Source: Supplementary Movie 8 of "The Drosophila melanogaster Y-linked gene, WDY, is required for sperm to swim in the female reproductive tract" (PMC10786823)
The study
The authors use CRISPR to make deletions in WDY, expected to be null, and examine sperm from mutant and control males in successive regions of the male and female reproductive tracts.

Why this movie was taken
It is one of a set filming sperm heads in the posterior testes, seminal vesicle, ejaculatory duct and uterus, for control and mutant. This one shows the seminal vesicle of a WDY mutant male (which allele is not stated); Movie 7 is the matching control. Sperm heads carry Protamine-GFP, shown here in greyscale; tails are not labelled. The male tract was dissected and mounted in 15 µl PBS, with spacers to keep the coverslip from compressing it. Single panel. The movie is a screen recording of the microscope preview window; the methods describe conversion to a constant 60 frames per second, and many frames in the file are repeats. No clock or scale bar is visible in the frames supplied.

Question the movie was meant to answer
Do WDY mutant sperm heads move within the seminal vesicle, and if so, how?

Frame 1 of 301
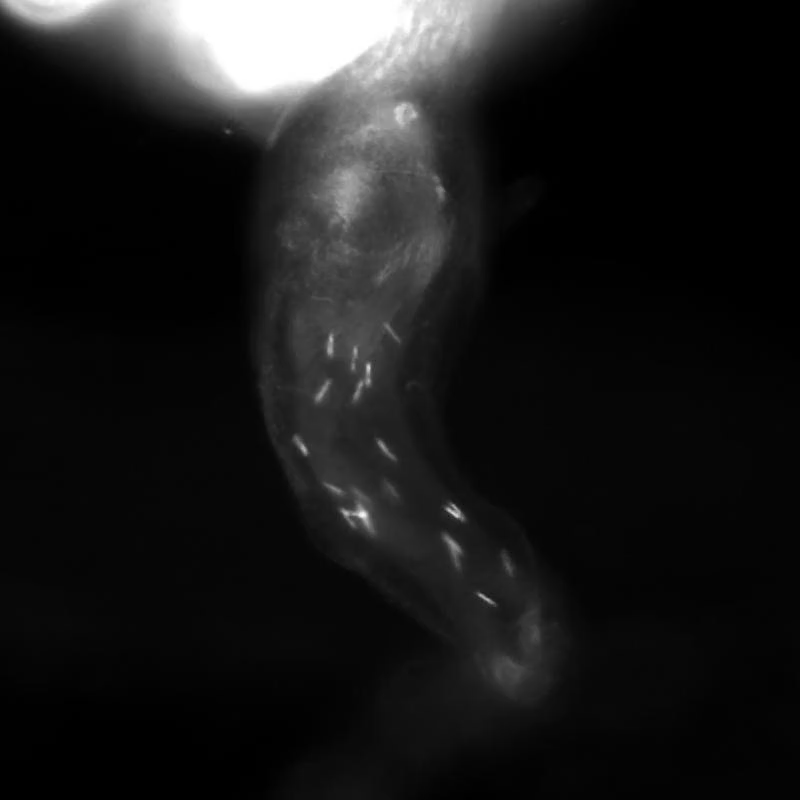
The seminal vesicle is the male's sperm store: mature sperm leave the testis, collect in its lumen inside an epithelium and muscle sheath, and later pass to the ejaculatory duct. In Drosophila each sperm pairs a needle-shaped head, about 10 µm long, with a tail almost 2 mm long, whose dynein-driven axoneme bends to produce movement. Protamine-GFP packages the condensed sperm DNA, so only heads show here, and tail activity must be inferred from how heads are pulled, pushed or turned. In wild-type males, stored sperm are typically crowded and already moving. WDY is a Y-linked gene, and the question is whether sperm lacking it still move in this organ.

Here the vesicle holds few sperm: roughly twenty separate heads lie in its middle and far portions, whereas a full vesicle from a mature male typically holds hundreds. Most lie roughly along the lumen's long axis, probably because their unseen tails run along it, though some cross in a cluster. The end next to the intensely bright tissue, probably testis, shows diffuse signal without clear heads. The scarcity could reflect poor transfer from the testis, reduced production or male age. The heads are straight and slender, so nuclear shaping looks grossly normal, but one frame cannot reveal motility.

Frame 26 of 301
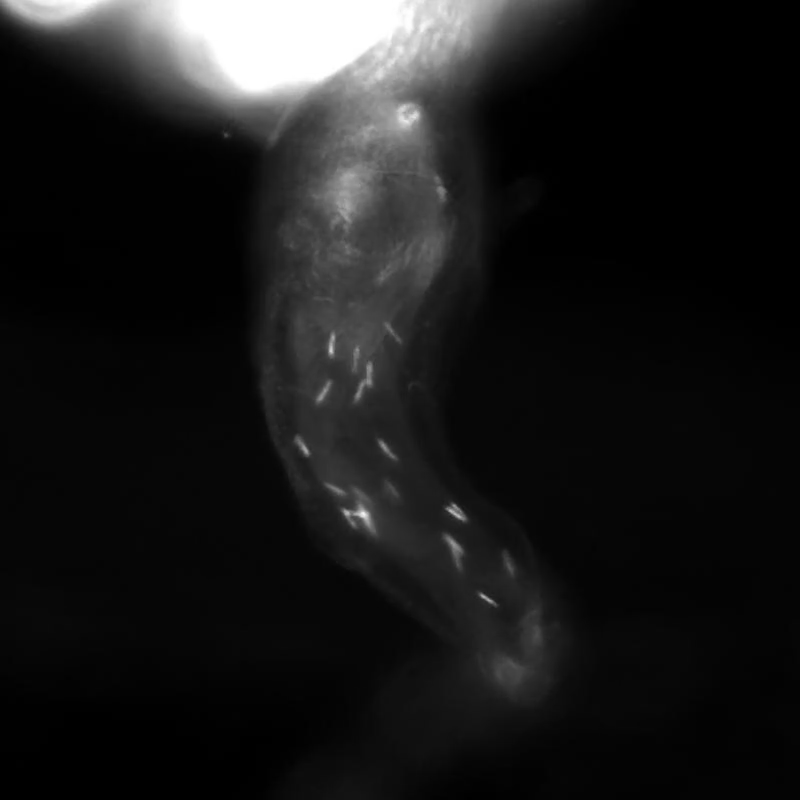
The mutant sperm are holding still: over this interval no head swims, turns or oscillates against its neighbours. Each keeps its angle and spacing, including the crossed heads in the cluster and the loose group nearer the testis end. The only displacement is a tiny sideways shift, far less than a head length, shared by heads throughout the vesicle. That fits passive carriage by slight organ or sample movement, since tails beating independently would push heads in different directions.

At the file's frame rate this covers only about 0.4 s, and repeated frames leave few independent views. Still, if these tails were bending strongly, some heads should probably have been jerked or rotated. The axonemes may be inactive or beating too weakly to move the heads, but the unlabelled tails could also be moving far from them. Slow beating, or sperm damaged by dissection, remains possible; longer observation and the control would help separate these.

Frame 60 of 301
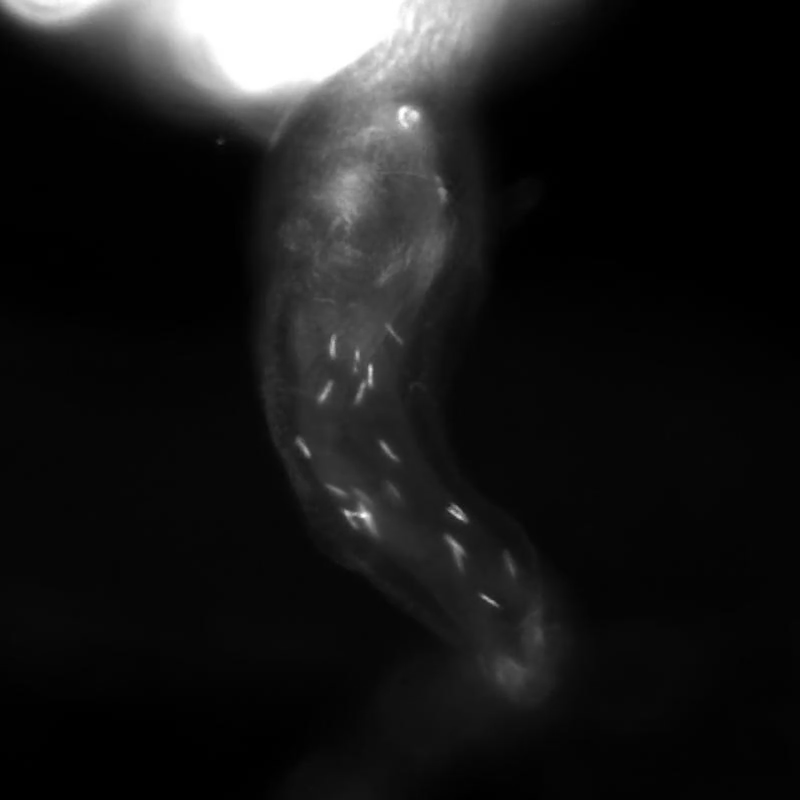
The mutant sperm are still not swimming. About one second into the file, every head I can follow keeps its place and angle, and the crossed heads in the cluster have neither separated nor swivelled. In the loose group nearer the testis end, two or three heads change slightly in sharpness and outline. The ring-like structure near that end brightens too, so a small focus or depth change explains this better than tail-driven motion.

What moves is the organ, slightly: the heads, the vesicle wall and most of the tissue at the testis end shift together, sideways and a little away from the testis, by less than a tenth of a head length. The edge of the bright tissue does not follow them away from the testis, so the vesicle itself is moving rather than only the field of view. A weak contraction of the muscle sheath or settling of the preparation could do this, and the frames cannot separate them. The heads' passive ride strengthens the case that little tail force reaches them, though it does not show that the axonemes are inactive.

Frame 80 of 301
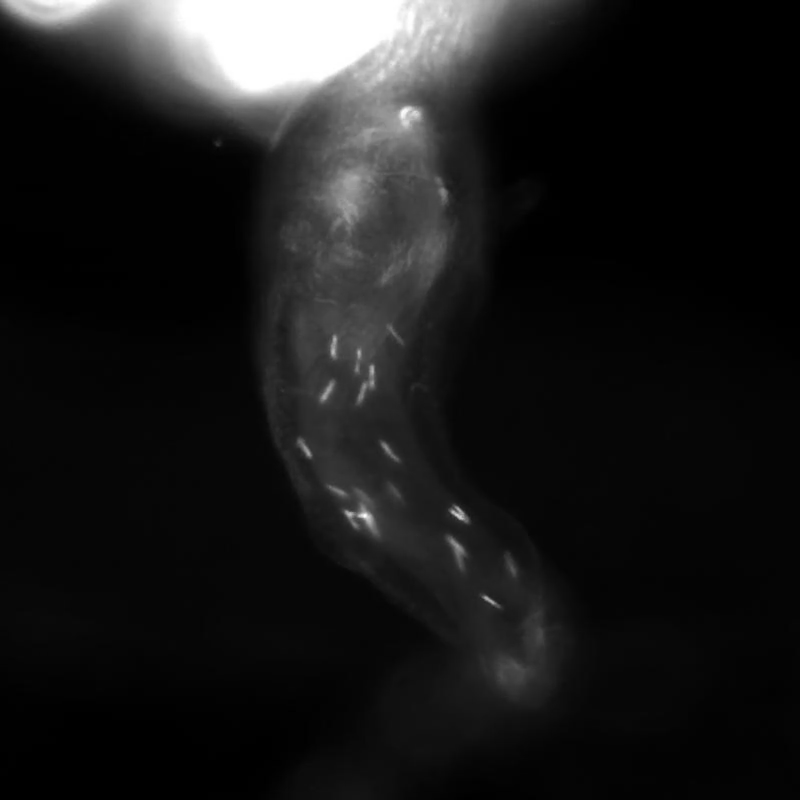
The mutant sperm remain immobile relative to one another. Over this further third of a second of file time, the crossed heads in the cluster keep their arrangement, and neither they nor the loose group nearer the testis end advance, turn or oscillate. The heads instead shift together, by much less than a head length, in the same direction as the ring-like structure near the testis end. One head in the loose group dims and looks more broken along its length without changing angle, which fits a slight change in depth better than bending of the rigid, condensed nucleus.

The vesicle wall moves with the heads, while the edge of the bright tissue shifts only about a third as far, so movement of the whole field alone does not explain the drift; the organ is probably settling or its muscle sheath is contracting weakly. The sperm are carried along with it, and still no tail-generated force shows at the heads. Inactive axonemes would explain this, but so would tails beating weakly or only far from the heads.

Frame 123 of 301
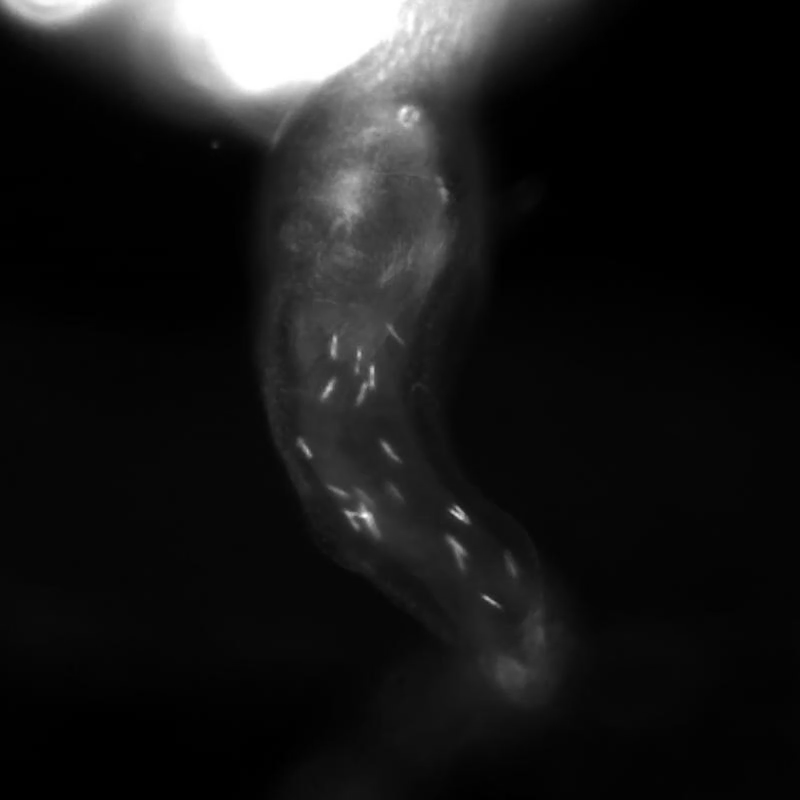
One mutant sperm head slips along its own axis while the rest stay still and the vesicle around them nearly comes to rest. The slipping head is the slanted one in the loose group on the side opposite the oblique head at the group's edge. Over about 0.7 s of file time it slides toward the testis end by roughly an eighth of a head length without swivelling, and brightens slightly. Its neighbours, the crossed heads in the cluster and the far-end heads keep their angle and spacing, so the organ's drift cannot account for this slip. A weak pull from its own tail, along which the head would naturally slide, is possible; local fluid movement is another explanation.

The earlier shared drift has almost stopped, and no other head clearly moves on its own, as expected if the sperm had only been carried by the organ. The fleck outside the vesicle keeps creeping while the heads stay put, so it is probably floating free in the PBS.

About two seconds in, no head swims or rocks. Little tail force reaches most heads, but the unlabelled tails leave open whether the axonemes are inactive or beating without effect here.

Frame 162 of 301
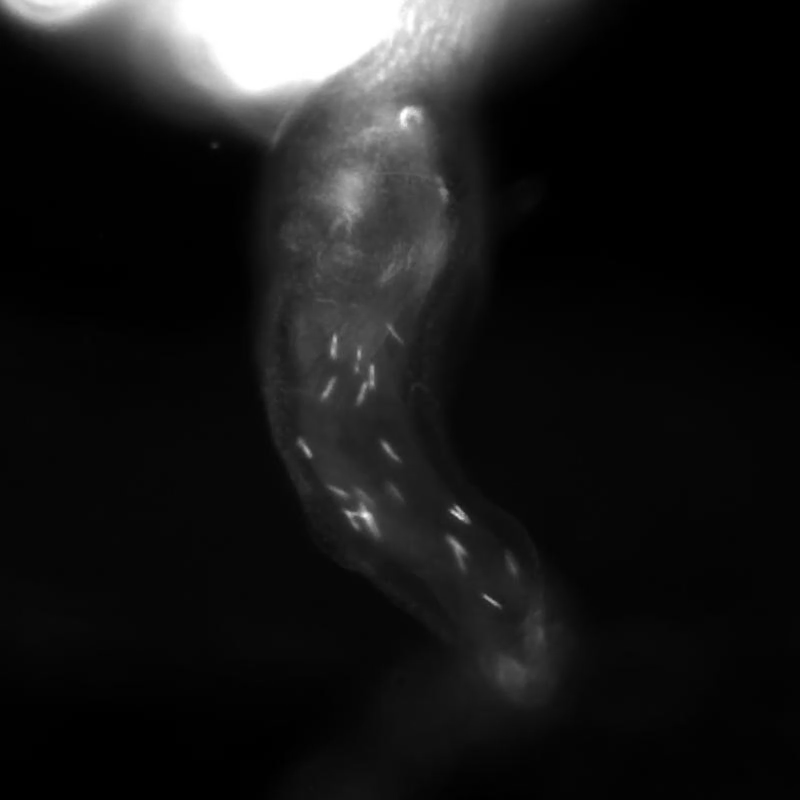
The stored mutant sperm are as still as they get in this vesicle, and the organ is at rest with them. Over about 0.65 s of file time, the crossed heads in the cluster, the loose group and the heads at the far end all keep their angle and spacing, and the slanted head that had been slipping stops.

The clearest change is in the ring-like structure near the testis end, which gradually goes from a nearly closed ring to an open C. The wall and streaks near it stay in place and the heads stay equally sharp, so neither a sheath contraction nor a uniform focus change is likely; the structure itself is probably tilting or changing depth. The ring's identity is unclear; a curled sperm or other debris is possible, so its change is not evidence of sperm motility.

Nearly 2.7 s into the file, no effective tail-driven head movement is visible in this interval, but this still cannot distinguish inactive axonemes from beating that fails to propel the sperm.

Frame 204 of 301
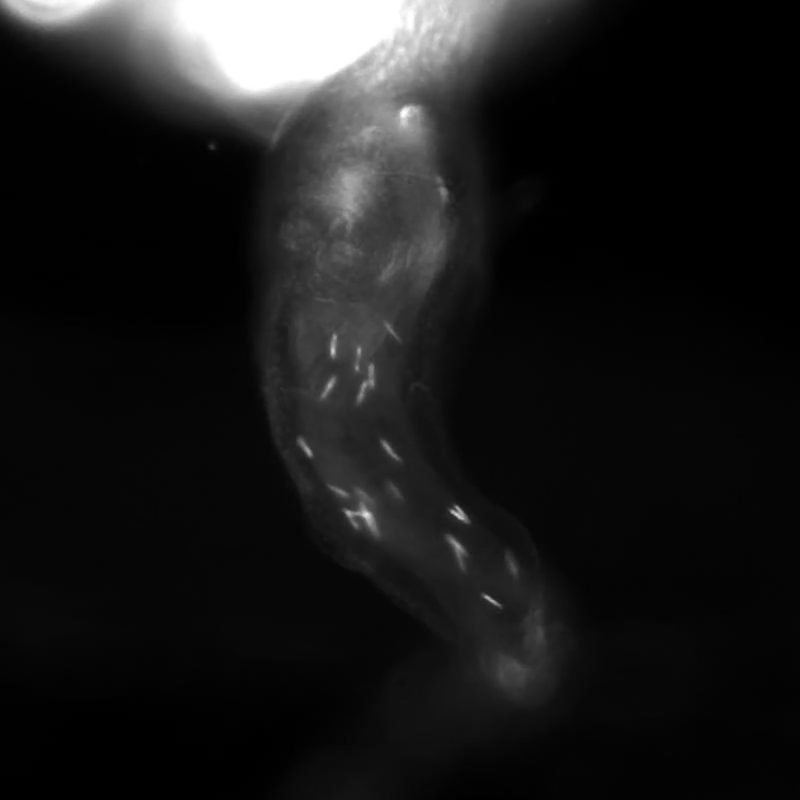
The vesicle's testis end begins a slow movement back toward the testis, and the oblique head at the edge of the loose group goes with it. Over this 0.7 s the head slides roughly along its own axis by about a tenth of its length. The streaked tissue between it and the testis end shifts in broadly the same direction, slightly less far. Most of the loose group moves much less, and the crossed heads in the cluster and the paired heads toward the far end keep their angle and spacing. The oblique head therefore does move relative to its neighbours, but a local pull on the tissue, perhaps from weak sheath contraction, could account for much of it. It does not swivel or rock.

The ring-like structure near the testis end keeps changing, from an open C to a compact bright spot with a faint remainder, more than the small shift of the tissue around it would produce, so the structure is probably also tilting or changing depth.

At about 3.4 s into the file, no head swims or oscillates. Little tail force reaches them, but that does not show that the axonemes are inactive; dissection damage or beating confined to distant parts of the tails remains possible.

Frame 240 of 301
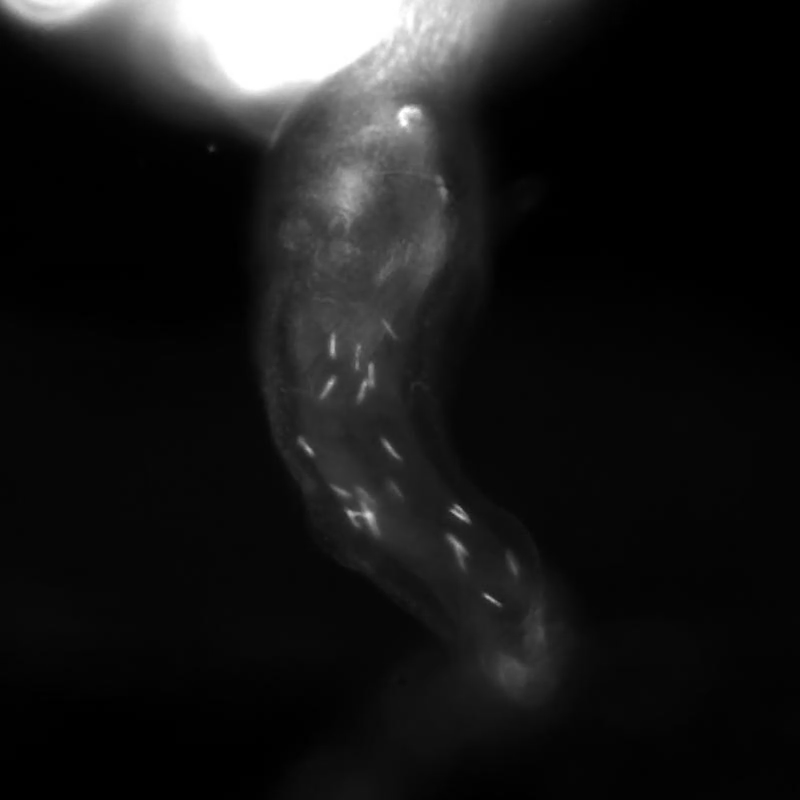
The vesicle is deforming slowly, and its sperm are carried unequally. At about 4 s of file time the tissue at the testis end has moved further back toward the testis, while heads and wall in the middle and far portions drift slightly sideways. The loose group lies between and creeps toward the testis end by less than a tenth of a head length. The oblique head at its edge moves at least twice as far as its neighbours, about as far as the streaked tissue closer to the testis, without rocking. So its slide looks mainly like a ride on that tissue, although a small pull from its own tail cannot be excluded. In the cluster and at the far end, heads that cross or lie side by side keep their contacts and nearly all their angles.

Near the testis end, the compact bright structure gradually reopens into a C, partly reversing its earlier change. This happens while the tissue below it is moving steadily one way, so the structure is probably tilting or changing depth independently.

Weak sheath contraction or settling could stretch the vesicle like this. The sperm still show no swimming or beating-driven movement, without showing whether the axonemes are silent.

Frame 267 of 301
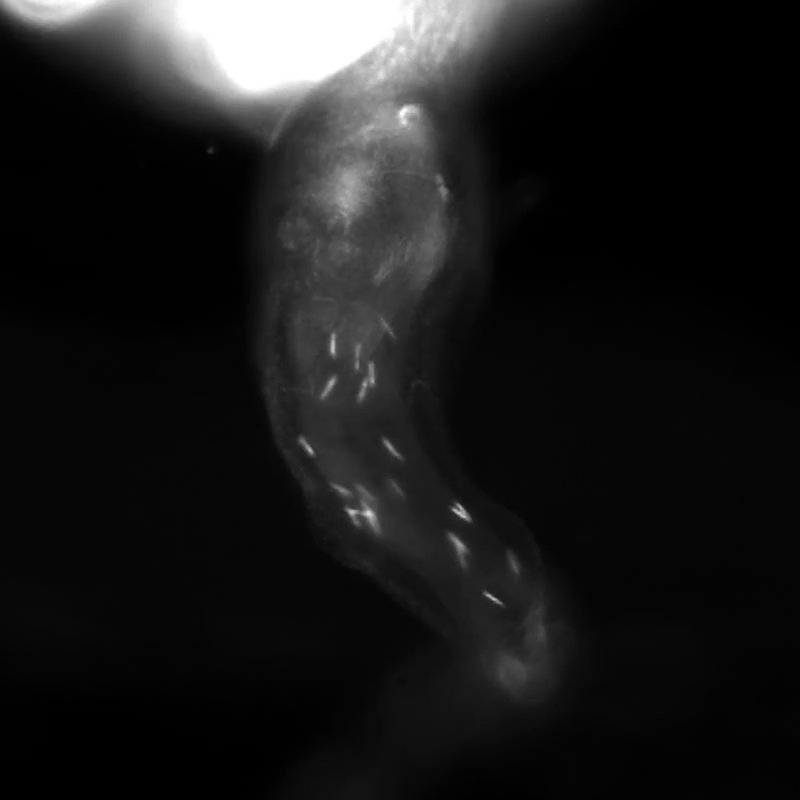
The mutant sperm again show no swimming or beating-driven head movement, at about 4.4 s of file time. Heads in the cluster and at the far end shift together with the wall by a tiny fraction of their length, while crossed and side-by-side heads keep their arrangement. In the loose group most heads hold nearly still; the obliquely lying one at the edge slides another tenth or so of its length toward the testis end, without swivelling or reversing. The streaked tissue next to it moves the same way, about half as far. Beating would be expected to rock a head back and forth, so this slow slide is more likely local tissue or fluid movement, though a weak pull from its own tail cannot be excluded.

The C-shaped structure near the testis end stays open and dims slightly, with little change in the wall beside it. The vesicle is still deforming slightly at its testis end, and its sperm remain largely passive within it.

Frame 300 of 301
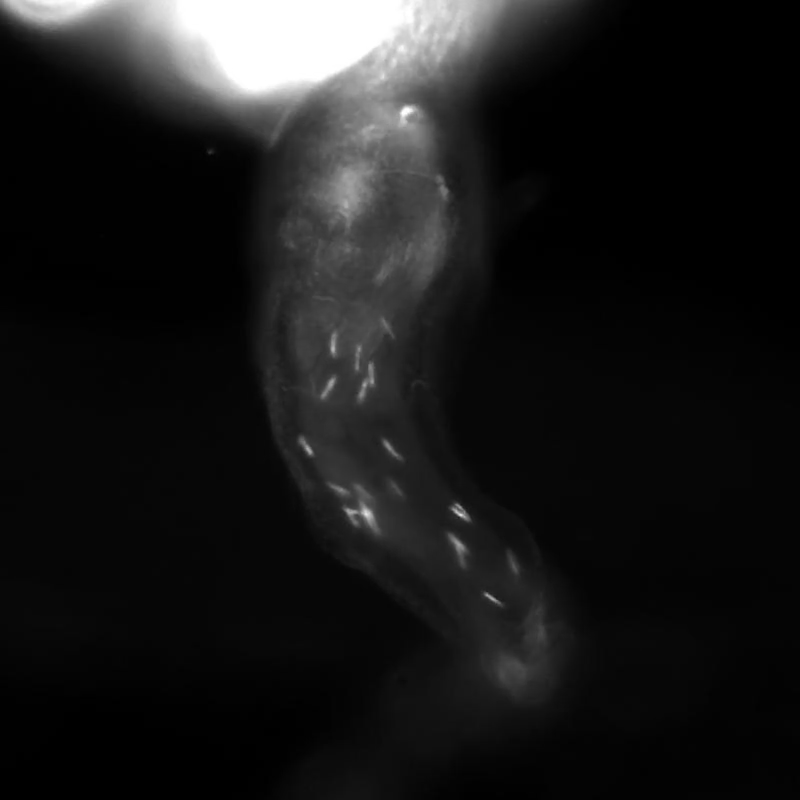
The mutant sperm reach the end of the movie, about 5 s of file time, without swimming. Heads in the loose group keep their angles and spacing. The oblique one creeps a little farther and then stops, as does the retreat of the streaked tissue beside it, so its slide looks more passive than tail-driven. Part of the vesicle's middle eases back: in the cluster, the crossed heads and a slender head beside them slide back together by about a tenth of a head length, more than other heads in the middle and far portions. No head travels or rocks repeatedly, so local relaxation or fluid movement is likelier than beating, although a weak tug from a tail cannot be excluded.

The C-shaped structure near the testis end becomes more compact again while the adjacent wall barely moves, favouring slow tilting of that structure over a sheath contraction.

Overall, these heads move mostly passively, but this does not mean that loss of WDY silences the tails. In a companion movie, sperm dissected from seminal vesicles of WDY males bend their tails back and forth. Beating in this vesicle may therefore be suppressed, or may fail to move the heads; deciding between these requires labelled tails.

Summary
The seminal vesicle stores mature sperm in a lumen enclosed by epithelium and muscle. Each sperm has a short, rigid head, marked here by Protamine-GFP, and a long unlabelled tail whose dynein-driven axoneme normally bends, so tail activity is judged from the heads. This mutant vesicle holds roughly twenty distinct heads, many lying along the lumen. Over the first 1.3 s of file time (frames 1–80) heads and wall shift together by about a sixth of a head length, carried by slight organ movement or settling. This drift then stops.

One slanted head in the loose group slips along its own axis toward the testis end, by about a fifth of its length in all and fastest between frames 80 and 123. From about 2.7 s (frames 162–300) the tissue at the testis end moves slowly back toward the testis while the middle and far portions drift slightly sideways. The oblique head at the edge of the loose group slides by about a third of its length in roughly the same direction as the tissue beside it, but farther, and stops near the end. The cluster eases back slightly in the last half second. Nothing swims or beats rhythmically.

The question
The mutant sperm heads hardly move on their own in this vesicle. They show a small shared drift (frames 1–80), near stillness except for one slipping head (frames 80–162), then slow, uneven carriage as the vesicle deforms (frames 162–300). No head swims, swivels or rocks repeatedly.

The movie answers clearly for obvious head movement in this sample, but only partly overall. In the matching control, Movie 7, the vesicle is packed; its heads also do not race about, but they rearrange more: the typical shift relative to neighbours is about twice as large, if magnification is the same, and some heads change shape or come into view. Crowding differs so much that this contrast cannot be assigned to WDY alone. Nor does stillness here mean silent axonemes, because WDY sperm dissected from the vesicle bend their tails repeatedly in Movie 2. This movie covers one vesicle for about 5 s of file time, with repeated frames; more males are needed.

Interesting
First, the slanted head slips while its neighbours and the wall are almost at rest, and the oblique head slides farther than the tissue moving beside it. A weak tail force could do this, as could local fluid movement. I am confident of both slips, not their cause. Label the tails and film longer, comparing untreated sperm with sperm whose dynein is inhibited.

Second, tails that can beat after dissection leave heads nearly still inside the organ. Beating may be suppressed there, confined to distant parts of the tails, or too weak to move the heads. This is a guess, because the two movies show different preparations. Film labelled tails in the intact vesicle, then open it while filming.

Third, the vesicle holds few distinct heads, whereas the control holds well over a hundred and the posterior testis of a WDY male in Movie 6 contains many. This favours reduced transfer over absent production, as in dTSSK2 mutants, whose poorly motile sperm stay in the testis [PMC12059139]. The low count within this view is clear, but male age or mating could also explain it, and heads out of focus could be missed. Count heads through whole vesicles and testes from virgin mutant and control males of matched age.

